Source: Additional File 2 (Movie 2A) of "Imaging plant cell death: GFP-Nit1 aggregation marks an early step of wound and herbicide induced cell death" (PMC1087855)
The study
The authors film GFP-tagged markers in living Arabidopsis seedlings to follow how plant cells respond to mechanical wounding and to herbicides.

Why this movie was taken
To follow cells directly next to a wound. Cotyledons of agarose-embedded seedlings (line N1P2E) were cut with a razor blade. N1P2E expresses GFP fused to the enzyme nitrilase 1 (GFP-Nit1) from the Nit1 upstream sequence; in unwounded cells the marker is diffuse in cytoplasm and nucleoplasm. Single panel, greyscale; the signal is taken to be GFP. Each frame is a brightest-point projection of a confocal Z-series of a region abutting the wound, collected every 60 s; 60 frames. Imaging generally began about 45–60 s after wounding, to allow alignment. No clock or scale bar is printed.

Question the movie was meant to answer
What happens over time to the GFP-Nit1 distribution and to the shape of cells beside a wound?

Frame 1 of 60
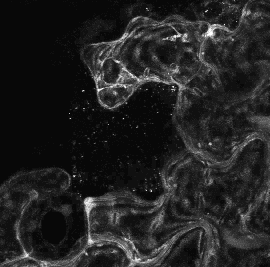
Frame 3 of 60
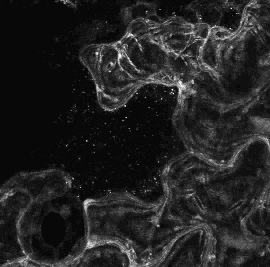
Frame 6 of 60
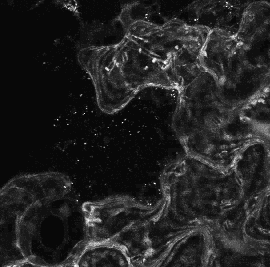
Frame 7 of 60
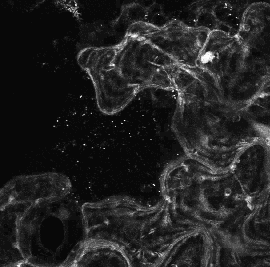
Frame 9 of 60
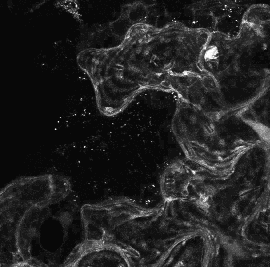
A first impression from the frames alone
The middle cell's probable nucleus appears to brighten as well as deform. Seen: the wedge is dim grey in the earliest frames, distinctly brighter from about frame 9, and among the brightest smooth bodies by frames 44-55, before it withdraws. The notes treated it only as evenly bright. A smooth patch in the large cell seems to stay in place without a comparable rise. Known: GFP-Nit1 enters nucleoplasm. Inference: the marker may be accumulating in the nucleus of a wound-adjacent cell, or the body may be rising further into the imaged depth as its strands pull on it.

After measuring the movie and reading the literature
Brighter nucleus probably reflects changing imaged depth
One probable nucleus in a living plant cell beside a cut becomes almost twice as bright, but nearby tissue shifts through the imaged depth during the same minutes and the body changes shape, so the movie gives no good evidence that protein gathers inside it.

The deciding test cannot be run: the movie contains only brightest-point projections, so depth and true protein content cannot be separated. What follows rests on one body in one cell.

That body, a smooth wedge that is probably a nucleus, does brighten. The full-frame version of the same recording shows it whole. With thin strands filtered out it goes from 87 in frames 1-3 to 133 by frames 7-10 and 161 by frames 39-46, a 1.84-fold rise, with a jump at frame 7. The large-cell patch rises only 1.16-fold. Of six such bodies measured, two rise at least 1.5-fold and four change by 16% or less. The first reader saw correctly.

The more likely cause, about 65%, is a change in imaged depth. Stacks are only 20-25 um deep. During frames 1-10 the right-hand cells change from textured outer cytoplasm to empty lumens with crisp walls. Of 104 interior blocks, 27 lose signal and 6 gain, with the losses clustered on the right; coverage in the losing blocks falls from 0.65 to 0.34 by frame 7. In-plane motion is fastest then and not rigid, about 9 px at the right walls and 3 px at the upper margin by frame 9. The second brightening body has an adjoining bright band that more than doubles as well (57 to 127).

Several measurements do not fit neatly. Seventy-one blocks do not change. Losses are gradual, whereas the wedge jumps. The cell's own outer cytoplasm gains coverage until frame 6 and disappears only at frames 11-14, after the jump. Nearby side walls change by 10% or less, and the wedge ends about 30% brighter relative to its own cytoplasm band. The later rise accompanies a general increase in signal, not further loss of outer cytoplasm. Terrace bands gave no usable depth measure.

The 30% excess could therefore be the body moving in depth, changing from broad spindle to compact wedge, or true import. Import gets about 10%. A gain change does not explain the first jump, because the frame mean stays at 34-35.

The paper does not discuss it. Figure 2B shows this field for a collapsing neighbour and its right edge leaves the wedge out. Figures 1, 3 and 10 show aggregation and nuclear loss, not gain. None of three other recordings shows a comparable rise by eye. The nearest other paper opened concerns touch-induced cell reorganisation. This is best filed as a probable depth and shape artefact.

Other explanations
1. Shape alone (the body turns edge-on or rounds up), about 15%. For: broad spindle becomes compact wedge; independent of other cells. Against: half-maximum area is not smaller at the frame 7-10 jump (409 versus 375 px), though that area is unreliable.
2. Net GFP-Nit1 accumulation in the nucleus, about 10%. For: about 30% excess over same-cell cytoplasm, own outer cortex not yet lost at the jump, marker known in nucleoplasm. Against: 4 of 6 bodies change by 16% or less; excess appears during the fastest tissue movement and then stops growing. Not excluded.
3. The body alone is pulled up by strands, about 5%. For: tails and strands. It would also explain a jump before the cell's own cortex leaves the stack. No pull or Z motion was measured.
4. Gain, laser or display change, about 5%. Frame mean stays 34-35 in frames 1-9 and upper nuclei change 5-7%, so it does not explain the first jump; the field-wide rise at 23-28 may include it.

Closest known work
PMC1087855 (source, opened): same recording. Same: nuclear change after wounding. Differs: it reports contraction and loss of nuclear label in dying, aggregated cells, whereas this cell has no obvious aggregation and its probable nucleus brightens.
PMC2435237 (opened, passages on nuclei): touch reorganises GFP-tagged components in Arabidopsis epidermis, and it cites earlier work on nuclear migration to contact sites; no nuclear intensity of a soluble marker.
PMC8222917 and PMC6682351 (not opened; search abstracts only): epidermal nuclei are elongated spindles; 3D imaging is needed for plant nuclei.
Left as new: only an unreplicated 30% excess over cytoplasm, confounded by depth and shape. Searches found nothing closer.

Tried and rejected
Percent-of-peak segmentation leaked into strands and failed on the large-cell patch; replaced by grey opening. Integrated projected signal (20k, 32k, 37k, 39k, 24k, 44k, 35k, 43k at half maximum) depends too much on threshold to test conservation. Terrace-band tracking for Z shift was inconclusive. S8 after about frame 46 rejected as a repeated image. Nuclear intensity in S3 was not measurable: nuclei are not cleanly separable from cytoplasm. S1 and S4 judged by eye.

